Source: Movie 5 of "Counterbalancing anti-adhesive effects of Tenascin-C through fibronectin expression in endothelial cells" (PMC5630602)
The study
The authors culture human endothelial cells on the matrix protein tenascin-C (TNC) and examine adhesion, migration, fibronectin matrix and the behaviour of fresh cells placed on matrices left behind by earlier cultures.

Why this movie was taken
It is the test condition of a pair; Movie 4 shows the control matrix. Human umbilical vein endothelial cells (HUVECs) were first grown on TNC-coated dishes and then removed, leaving their decellularised matrix. Naive HUVECs, not previously exposed to TNC, were plated on it and are filmed here. Single panel: phase contrast in grey with a green fluorescence overlay. The methods mention fluorescently labelled cells for tracking, but do not name the dye or say what green marks in this movie. The matrix itself is not stated to be labelled. Images were taken every 5 min for 24 h, stated to start from cell seeding (288 frames). 10x objective; no scale bar or clock.

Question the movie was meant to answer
How do naive endothelial cells move and arrange themselves over a day on matrix made by cells grown on TNC?

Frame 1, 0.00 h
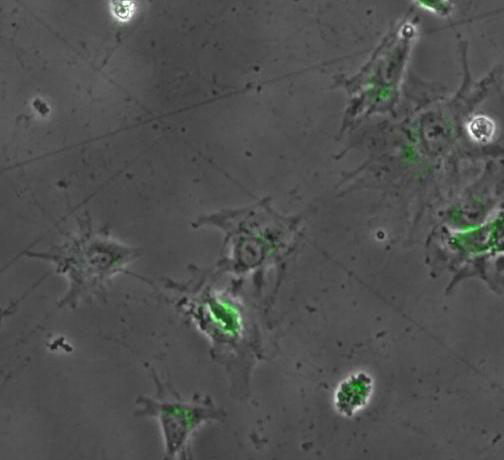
These are human endothelial cells, the lining cells of the umbilical vein, meeting a matrix they did not make. Such cells normally grip fibronectin through integrins, push out actin-driven lamellipodia, pull with actomyosin, and assemble secreted fibronectin into fibrils, while junctions join neighbours into a sheet. In other work, tenascin-C weakens fibronectin-based spreading, partly by interfering with syndecan-4 co-signalling. The experiment asks whether matrix left by cells grown on tenascin-C is enough to alter how naive cells move and arrange themselves. The matrix itself is not visible here.

Most cells have already attached and flattened, with nuclei visible through thin cytoplasm. Spreading like this usually takes tens of minutes or longer, so filming probably began some time after cells first touched the dish. Several cells are stellate, anchored by narrow, tapering processes rather than a broad continuous lamella, which suggests patchy adhesion or partial retraction; one frame cannot separate these. The cells are sparse, with a loose cluster on one side and no sheet. One labelled cell is compact, rounded and lumpy, so it may be poorly attached or dying. In spread cells the label is patchy beside the nucleus, as expected of dye held in vesicles, though its identity is not given.

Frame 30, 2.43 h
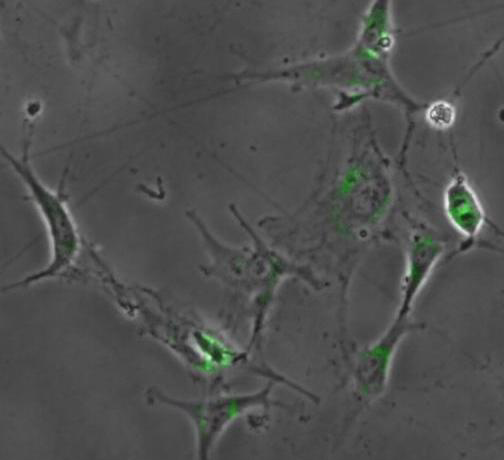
The cells are polarising and reaching for one another: many short processes are giving way to a few long ones, probably as Rac-driven protrusion holds at favoured ends while actomyosin withdraws the rest. The stellate cell at the edge of the group narrows into a crescent and migrates outward, while its brightly labelled neighbour elongates toward it. On the opposite side, a cell leaving the cluster extends a thin process and meets another nearly end to end. Phase contrast cannot tell whether these contacts are true junctions or only overlap.

Adhesion is labile but not lost. One labelled cell rounds up by 1.59 h and is elongated again by 2.01 h without an obvious sister. Another contracts from about 2 h into a bright lens with tapered ends; by 2.43 h a dark band splits its label in two, so it is probably in mitosis. A large neighbour stays thinly spread, so the matrix does not prevent spreading outright. The compact, lumpy cell I suspected was dying had flattened by 0.42 h, so it was viable and probably attaching late or re-spreading. Attributing this behaviour to the tenascin-C matrix needs the control movie.

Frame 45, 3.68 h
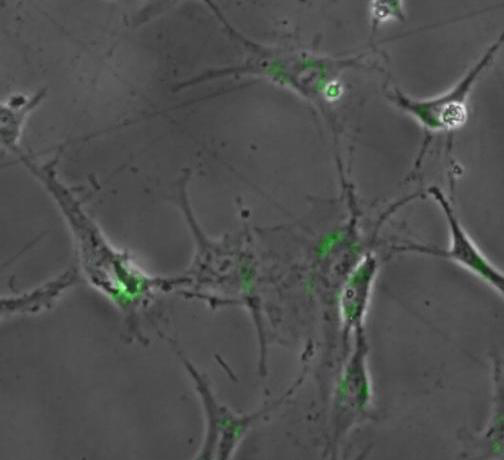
The cells are still proliferating: the bright, contracted cell at the edge of the cluster has divided. It is two touching spheres at 2.51 h, split along its former long axis, and by 2.68 h two labelled cells lie end to end, as expected if its vesicular label was shared between daughters. Both re-spread quickly and stay in contact through about 3.4 h. Then they pull apart: the upper one withdraws to a round granular body, the lower one slides outward, and thin strands remain that may be retraction fibres or lingering contacts. The matrix therefore supports division and re-adhesion.

Not all rounding is mitosis. A neighbouring cell contracts by 2.68 h, then lengthens and partly flattens without splitting, which suggests an actomyosin-driven adhesion cycle. It stays in line with the once-lumpy cell below it.

Elsewhere, the brightly labelled cell withdraws its outer tail and follows the crescent cell, while fine processes link it to the stellate cell behind. It also meets a process from the labelled cell below by 3.26 h and loses it by 3.6 h. Contacts keep forming and breaking, so the cells remain a loose, shifting network rather than a sheet.

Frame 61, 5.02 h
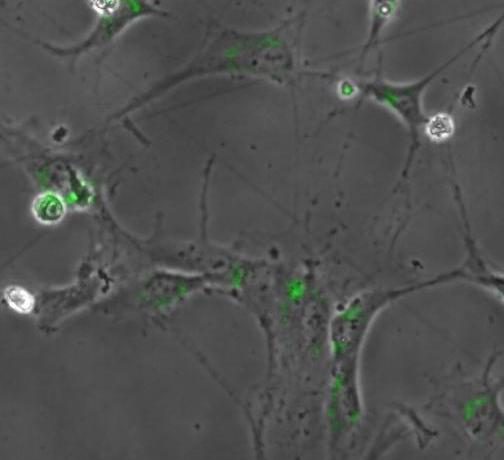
The cells are now gathering into a continuous multicellular strand. The labelled cell below the group again sends a long process to the brightly labelled cell, which it reaches by 3.93 h. It then narrows into a spindle, releases its rear, which leaves a thin probable retraction fibre, and draws its body up to its neighbours by 4.77 h before flattening among them. This fits front adhesion followed by actomyosin-driven rear release. A second cell, from the opposite side, advances and broadens beneath the brightly labelled cell.

The daughters stay apart. The upper one settles beside the round granular body as a three-armed cell, while the lower one leaves the field by about 4 h, trailing long thin strands. Behind them, the neighbour that contracted at 2.68 h and the once-lumpy cell below it close into a column. The upper column cell thickens its link along the strand toward the departed daughter, and smooth, concave free edges suggest tension. Meanwhile the triangular cell above loses its process toward the group, so joining remains selective.

The small, round labelled body stays behind as that cell moves off, so it is probably debris or a dying cell. A larger round labelled body appears beside the brightly labelled cell at 5.02 h; mitotic rounding, detachment or arrival from elsewhere all remain possible.

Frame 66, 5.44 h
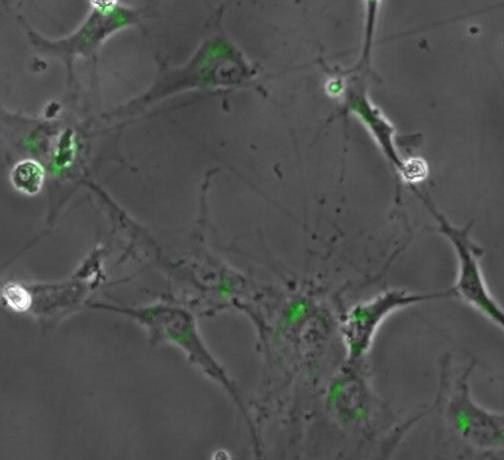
The network is rearranging through tension: cells shorten along some links while letting others go. The three-armed cell on the far side, which is the upper daughter, keeps its shape until 5.27 h, then loses its outer arm within about 5 min and straightens into a spindle. It now lies in line with the cell below, probably its sister coming back into the field. That speed fits adhesion failure and elastic recoil, with its other contacts bearing the load. A chain of spindles results, so sisters that had separated are linked again through old strands.

In the main strand, the two column cells diverge: the upper one contracts toward its far-side link, while the lower one spreads behind it. The recently joined labelled cell narrows again, and the thin tail I called a probable retraction fibre thickens into a process, so its rear was probably still anchored and its integration was only temporary.

The round labelled body stays round without visibly dividing, then loses its labelled bridge to the brightly labelled cell by 5.44 h. Mitosis looks less likely than a loosely attached or dying cell, but is not excluded.

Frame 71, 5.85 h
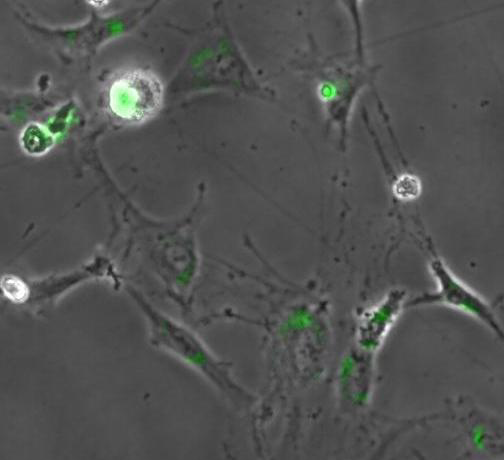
The network is breaking links under tension, with cells withdrawing toward whichever anchor holds. On the far side, the upper spindle shortens between 5.44 and 5.69 h into a small stellate form, leaving two thin strands, probably retraction fibres, to a round body. The chain I described was therefore short-lived. The cell in the middle of the group draws away from its neighbour by degrees, then abruptly between 5.77 and 5.85 h, compacting behind smooth concave edges toward its other arms. This suggests actomyosin load building until the rear adhesion failed, although weak adhesion alone could also allow it.

Other links persist: the column cells narrow and align, and the upper one stays joined to the lower far-side cell.

The round labelled body returns beside its bright neighbour by 5.52 h, so the lost bridge was temporary and the body is probably loosely tethered. It still has not divided. The large, brilliant round body appears only at 5.85 h, too suddenly for rounding in place; it is probably a detached cell drifting in.

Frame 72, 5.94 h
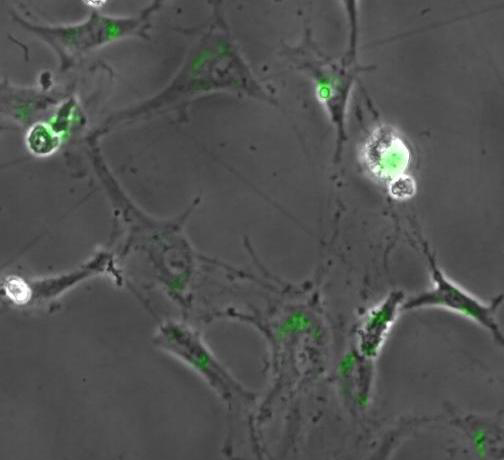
The large, brilliant round body is a non-adherent cell or small clump carried by the medium. In about 5 min it crosses several cell widths to rest against the small round body on the far side, much farther than an endothelial cell could crawl in that time. This strengthens my drifting-cell reading. Its label fills one part diffusely while the rest is granular and unlabelled, so it may be a dying cell or an aggregate. The smaller body does not move, so it is probably still tethered.

Among attached cells, tension continues to break links. The labelled spindle below the middle cell abruptly withdraws its upper end, leaving a thin line along its former path, probably a retraction fibre, while its lower end stays anchored. This fits adhesion failure and actomyosin recoil. The broad triangular cell above shows a long process meeting the middle cell's upper arm, but the floating body covered that path before, so this may not be new growth. The two column cells stay aligned.

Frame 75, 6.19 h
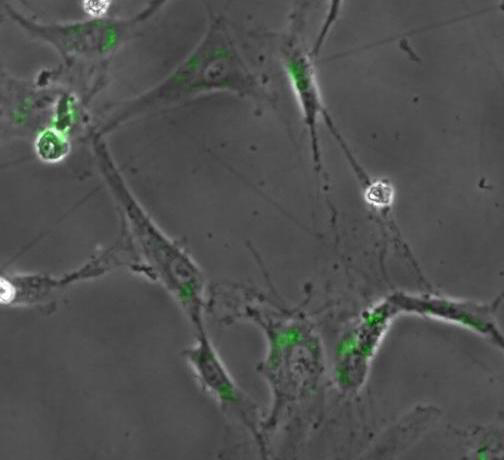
The network is pulling itself into straight, load-bearing lines. The middle cell draws in its broad lamella and side arms, mostly by 6.02 h, and becomes a spindle between the triangular cell above and the labelled spindle below. The latter swings round to meet it end to end, so last note's separation was brief. The link with the triangular cell persists, so tension probably runs through all three, although contact guidance could also align them.

On the far side, the lower cell loses its upper arm between 6.02 and 6.10 h, leaving thin strands. Its free edge then forms a smooth arc with the column cells, as expected if actomyosin load shifts to the remaining contact. The upper cell also narrows, but its strand to the small round body becomes a single straight process. I called such strands retraction fibres; at least one was probably a still-active tether.

Contraction is not universal: the cell beside the bright round body fans its tip toward the middle cell. The floating body has gone by 6.02 h, confirming it was not adherent.

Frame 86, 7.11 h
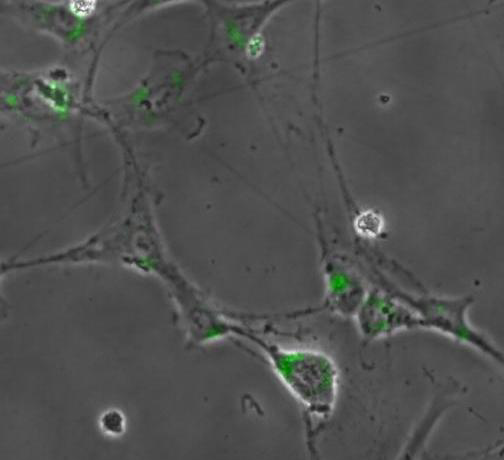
The cells are regrouping around open gaps, as spindles release and reform contacts. The far-side upper cell frees its lower tail by 6.36 h and retreats to the triangular cell, yet the strand to the small round body remains, continuous with a process from beyond the field. That tether was therefore probably not solely the upper cell's, as I had implied.

The column cells change order: the lower one slides past its dark-vacuoled neighbour, so they lie side by side by 6.52 h, spread, then compact with the former lower cell in front. The large flat cell holds its area until about 6.77 h, narrows, and contracts sharply between 6.94 and 7.11 h, keeping a tail and a link to the labelled spindle. Such rapid rounding of a well-spread cell fits entry into mitosis, with retraction fibres left behind, though adhesion failure under actomyosin tension would look similar at this stage.

The middle cell broadens again, with concave edges between its arms, while the triangular cell withdraws its long process after 6.94 h and becomes oval. The labelled round body leaves its neighbour by 6.61 h and drifts off undivided, supporting a loosely attached cell rather than mitosis.

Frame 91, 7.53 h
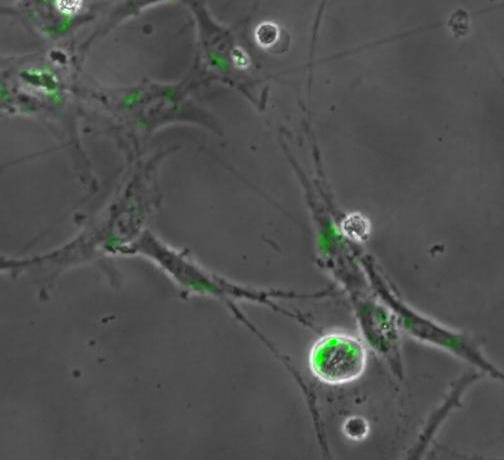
The large flat cell is entering mitosis. It draws in its tapered end between 7.19 and 7.28 h, leaving a short stub, and is nearly spherical by 7.44 h. Its label sits at the periphery around a dark central bar, probably chromosomes aligning at a metaphase plate, though no DNA marker confirms this. Mitotic rounding normally combines adhesion disassembly with cortical actomyosin tension and osmotic pressure. No division is visible yet.

A thin strand still spans from the labelled spindle to the rounding cell at 7.28 h, then thickens and joins the supposed tail. By 7.53 h it runs past the sphere, so that tail is now probably a process of the spindle, perhaps growing along an old retraction fibre.

Elsewhere the network keeps remodelling. The spindle lengthens along its link to the column pair. The cell that slid past its neighbour now leads and extends into long processes beside the round granular body, while the vacuoled cell trails, so the column re-forms in reversed order. The middle cell's upper arm withdraws and broadens, so its connection to the cluster above weakens.

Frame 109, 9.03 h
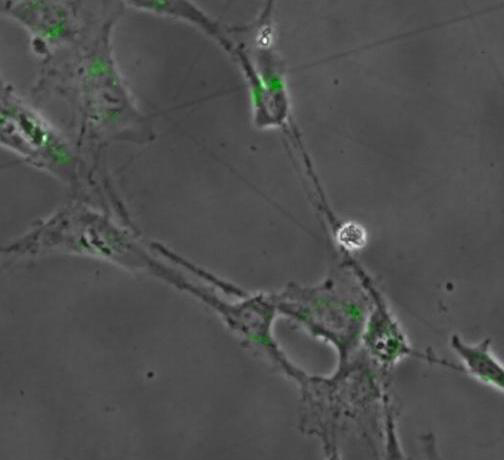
The large flat cell completes mitosis, confirming the earlier reading. It stays spherical for close to an hour with a bar, probably the metaphase plate, across its middle, then divides between 8.36 and 8.45 h roughly perpendicular to that bar. One new daughter is still round and strongly labelled at 8.53 h while the other already bulges and flattens. That may reflect unequal dye inheritance, but thickness also concentrates signal. By 8.78 h both are thin and spread, so this matrix supports rapid post-mitotic re-adhesion.

Their spreading rebuilds the network. The spindle advances to meet them, drawing its rear into long processes, and together the three enclose a gap whose smooth, concave edges suggest shared tension.

The column cells separate: the leading one migrates toward the far-side cell above and compacts, still tethered by thin strands, while the vacuoled one stays with the new daughters. The far-side cell beside it, probably one of the first division's daughters, retracts quickly by 8.78 h, leaving another strand. The middle cell's link to the cluster thickens again, so its weakening was temporary.

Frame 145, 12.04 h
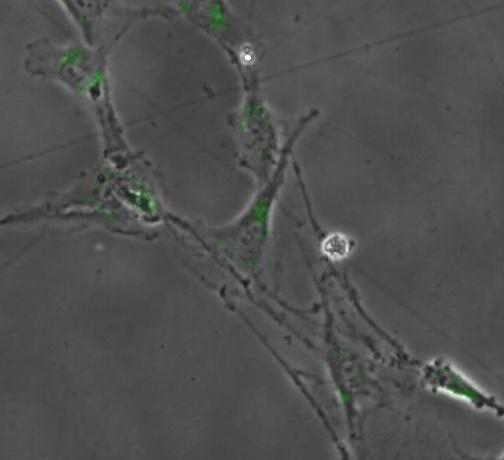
The network is coarsening: the cells give up the small three-cell ring and organise into longer strands around a much larger opening. The spindle frees its upper end from the ring by 9.87 h, so the ring comes apart, and only thin lamella and strands cross its place. What is probably the former leading column cell withdraws until about 10 h, then comes back along its thin strands. By about 10.5 h a thick process joins it to the upper new daughter and its body follows from 11.04 h, completing a cord with smooth, concave edges. This suggests that tethers guide cells back and that tension shapes the cord, though matrix tracks could contribute. The new daughter then releases its side near the bright round body and narrows, its upper process overshooting its neighbour.

Cells also exchange places. The brightly labelled cell advances into the strand as the middle cell retreats outward as a spindle. The former spindle slides along the strand, leaving several long thin strands. The vacuoled column cell polarises away, its rear beaded and ruffled from 11.54 h, consistent with contractile rear release.

The round body stays nearby undivided, so it is probably tethered debris or a dying cell.

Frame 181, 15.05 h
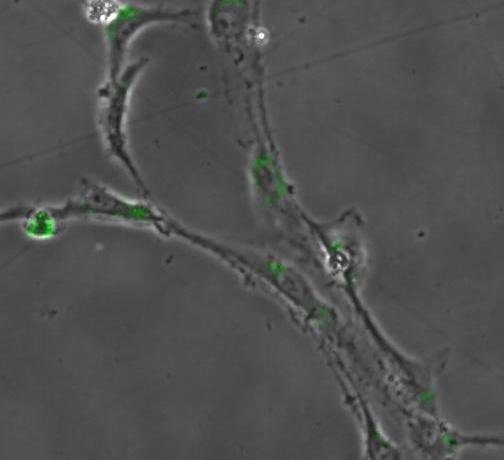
The network now has persistent routes along which cells trade places: the large opening stays, while the cells around it move on. The brightly labelled cell at the junction contracts and leaves along the outer branch by 13.55 h. A cell from the adjoining arm slides into its place by about 14.5 h, then turns onto that branch, and a weakly labelled spindle follows. On the opposite side, the cell that came back along the strands narrows and passes the new daughter by 13.55 h, then fans out a lamella beside the round body as another cell descends behind it. Existing cell bodies, tethers or deposited matrix may guide this traffic.

The new daughter lengthens within the strand as its overshooting process is lost: the process thins and beads by 12.54 h, and its tip is briefly isolated at 12.63 h, like a shed retraction fibre. Below it, loose strands give way to closely aligned cells, and the bright contracted cell re-spreads and draws in alongside. Contraction and adhesion together probably thicken this cord.

The round body remains undivided. Another, strongly labelled, appears beside the outer branch only at 15.05 h; its origin is unclear.

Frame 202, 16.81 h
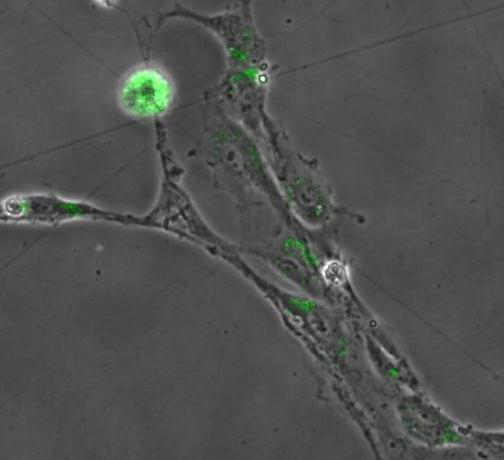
The cells keep trading places along shared routes, thickening one cord while emptying another. The weakly labelled spindle slides down to the junction by 15.64 h and spreads there as a three-armed cell by 15.89 h. The labelled cell behind it instead shifts toward the opposite cord, and the arm between them thins to a beaded strand. My last note treated the opening as persistent, but this side now has little cell body to hold it.

Traffic on the opposite cord runs both ways. Two cells descend, the lower one drawing up against the neighbouring strand, while the cell that had spread beside the round body leaves it and climbs back past the lower one. Adhesion between cells, or tracks in the matrix, could steer this.

The cell on the outer branch fans out until 16.22 h, then contracts into a spindle by 16.56 h, again suggesting an adhesion–actomyosin cycle.

The labelled round body from the outer branch was not adherent: one like it lies on the opposite cord at 15.14 h and is gone by 15.30 h. A large labelled sphere rests over the thin strand at 16.81 h. No cell body was there at 16.72 h, so it more likely drifted in than rounded for mitosis.

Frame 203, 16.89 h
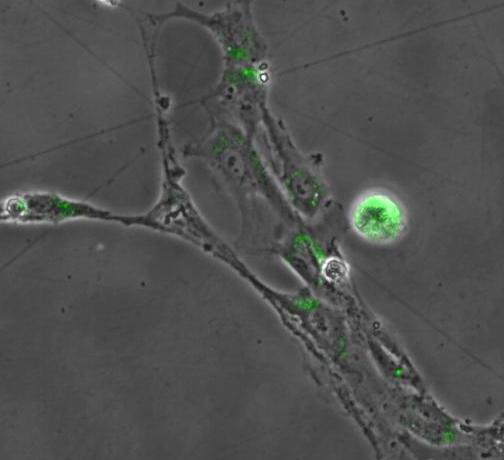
The large labelled sphere is a non-adherent cell, probably carried by the medium: in about 5 min it passes from the thin strand to the far side of the cord, much farther than a crawling endothelial cell could go. This confirms the drifting-in reading and argues against mitosis in place; its uneven, granular label does not show whether it is dying.

The beaded strand was not severed. It now runs continuously up to the upper cell's curved arm, whose tip has straightened to meet it, so this side of the opening still has a tether despite having little cell body. The sphere hid part of that path, so only the tip's contact may be new.

Within the cord, cells keep adjusting their grip. The broad cell draws part of its thin lamella into a pointed corner between concave edges, the labelled cell below narrows, and the outer cell loses its short trailing process. Small gaps open between neighbours, consistent with local adhesion release under actomyosin tension while the cord holds.

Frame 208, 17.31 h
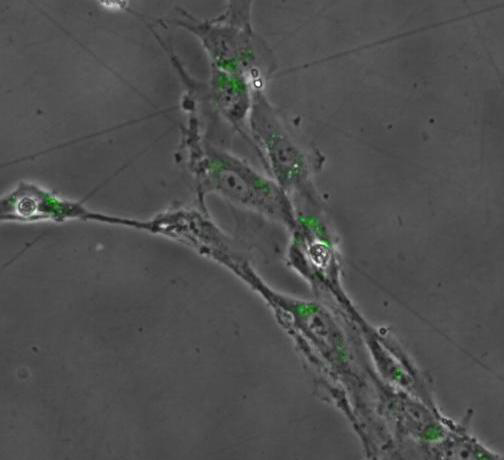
The cells are collapsing the large opening by sliding its tether sideways. By 16.98 h the three-armed junction cell begins to lose its upper corner and flattens into line with the lower strand. The beaded strand swings toward the cord and meets the tip of the broad cell by about 17.14 h, leaving only a thin tail to the junction. That cell draws in its thin lamella and becomes a spindle, so a smaller gap with smooth, concave edges remains below it. This suggests tension shortening the boundary, with the new contact taking load. Above, the upper cell's arm shortens and thickens by 17.31 h and a thin lamella spreads between it and the strand, so the loop there shrinks. The strand is being drawn into the cord rather than let go.

Along the outer side of the cord, a labelled cell replaces its narrow upper process with a broad, ruffling lamella and climbs past its neighbour, while the cell below fans out behind it. Actin-driven protrusion therefore continues alongside contraction.

The floating sphere is gone by 16.98 h, as expected of a non-adherent cell.

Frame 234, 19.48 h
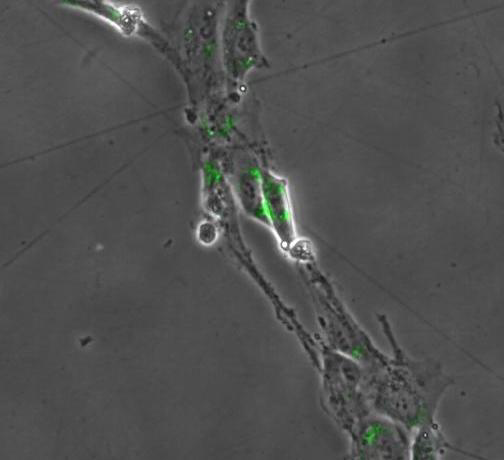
The network loses its outer branch, and the cord takes in what is left. The labelled branch cell migrates outward and is almost out of view by 18.06 h, leaving a thin strand and the round body it carried. Between 18.40 and 18.48 h the strand's outer end comes free. Its remnant, with the body still attached, draws back to the cord, mostly between 18.82 and 18.98 h, probably by elastic recoil and actomyosin shortening. My earlier "persistent routes" were therefore only temporary, lasting while a cell or adhesion anchored them.

Meanwhile the broad cell spreads across the small gap by 18.06 h, then narrows along the cord, reopening it by 18.40 h. It and the labelled cell below compact together and sit side by side by 19.48 h. The bright phase edges of the outer one suggest a thickened cell, either contracted or rounding for mitosis, and thickness may also strengthen its label; neither shows a plate or divides yet.

Traffic continues both ways: the outer cell keeps climbing while labelled cells descend beside it. At the lower end, cells spread into broad, touching territories.

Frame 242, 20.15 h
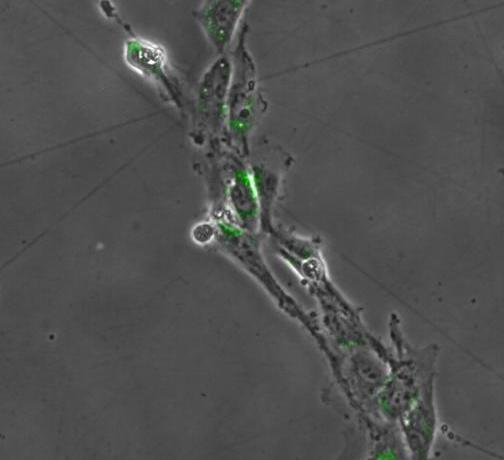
The cord is adding cells by division: the outer of the two compacted labelled cells was entering mitosis. A dark bar, probably the metaphase plate, crosses it by 19.57 h while its ends still taper along the cord, and by 19.74 h it is two spheres. The spindle therefore probably aligned with the cord, as retraction fibres and former cell shape guide spindles in other cells (PMC7614879). Both daughters elongate by 19.82 h, joined by a narrow neck, and flatten by about 20.07 h. The upper one spreads outward while the lower slides past the attached round body, so re-adhesion is again rapid.

Its undivided partner stays in place. The inner labelled cell moves down into the thin strand, which thickens. Above, cells descend and narrow into aligned spindles, while lower neighbours give up some broad territory. The labelled cell on the upper arm contracts toward the cord, leaving a beaded thread, consistent with rear release under actomyosin tension.

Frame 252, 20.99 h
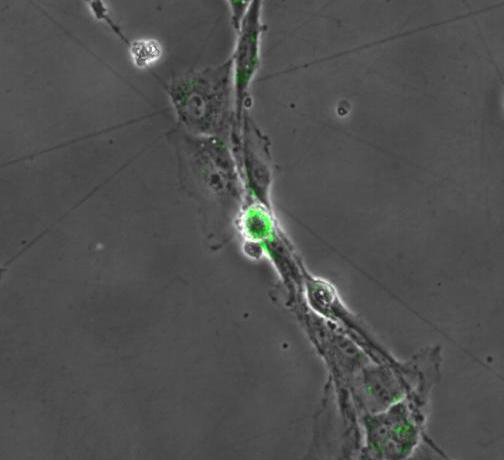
The cells are compacting the divided path into one cord, and another one is probably entering mitosis. The slit between the two cord strands narrows and closes by about 20.40 h, as neighbours draw together. The strongly labelled cell, probably the undivided partner from my last note, lengthens along the cord until 20.82 h, then becomes a bright sphere by 20.99 h. Its label rings a dark centre, but no metaphase plate or division is visible, so contraction or partial detachment remains possible. A labelled tail runs below it, perhaps a retraction fibre or part of a neighbour.

On the upper arm, the labelled cell advances into the cord through a broad, tensed web, then releases its rear between 20.74 and 20.82 h and flattens. It leaves a granular, unlabelled body on the thread, so much of the bright compact shape I attributed to contraction was probably attached debris or a dying cell.

Lower down, the cell carrying bright vesicles withdraws its lamella and becomes teardrop-shaped, consistent with actomyosin contraction along the cord.

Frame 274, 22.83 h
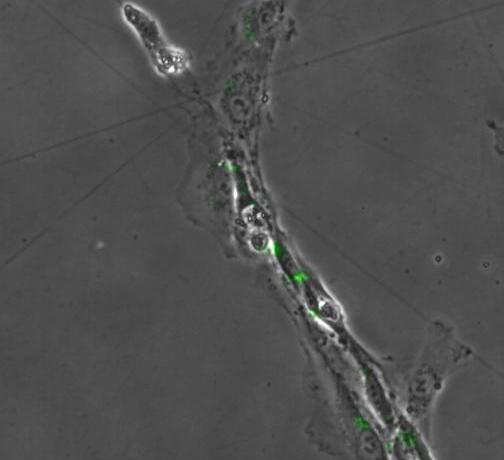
The cord gains another pair of cells: the strongly labelled sphere was in mitosis. It becomes an oval with label on either side of a dark oblique band by 21.32 h, and at 21.49 h it is two touching round bodies in line with the cord, the lower one carrying more label. They flatten by 21.57 h, lengthen along the cord and separate as two spindles by 22.24 h, so re-adhesion is again fast. A granular body is left between them, so partial blebbing or trapped debris complicates the reading.

The cord's strands fork briefly, then merge under one smooth, concave outer edge that straightens by 22.83 h, as expected when a tensed boundary redistributes load. Lower down, labelled cells narrow into spindles while an outer cell spreads away from them, and a broad lamella fans out beside the upper new daughter.

On the upper arm, a cell travels inward along the thread behind the granular body, releases its rear between 22.49 and 22.83 h and compacts, probably by actomyosin contraction. The "teardrop" cell was probably partly a round body lodged on the cord, since that body stays put while neighbouring cells elongate.

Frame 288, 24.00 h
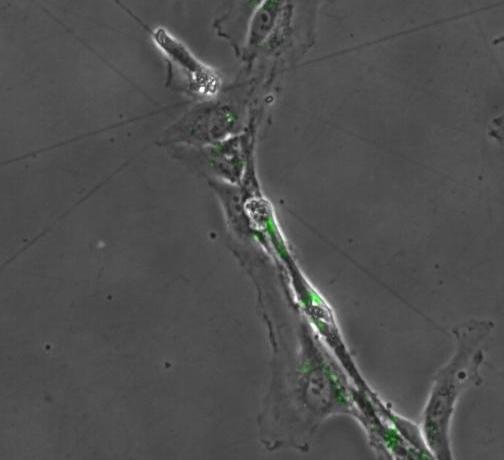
The cells end the day as a tensed cord, still trading places rather than spreading into a sheet. The broad lamella beside the upper new daughter belongs to a separate cell, which climbs past it by 23.83 h. Meanwhile the daughter shortens from a spindle into a small triangular cell, consistent with actomyosin contraction. A third, thinly spread cell is exposed below them, and the cell above migrates away along the arm.

The granular bodies beside the cord come together into one compact cluster by 23.83 h, probably pushed together by neighbouring cells. On the upper arm, the thread-borne cell creeps inward with its granular body at the front, so it carries that body along.

Lower down, a labelled cell climbs the cord's outer side behind a broad lamella, and its opposite neighbour narrows, leaving a taut, concave web between it and the cord. Adhesion, division and cord formation all occur on this matrix; whether TNC conditioning favours cords needs Movie 4.

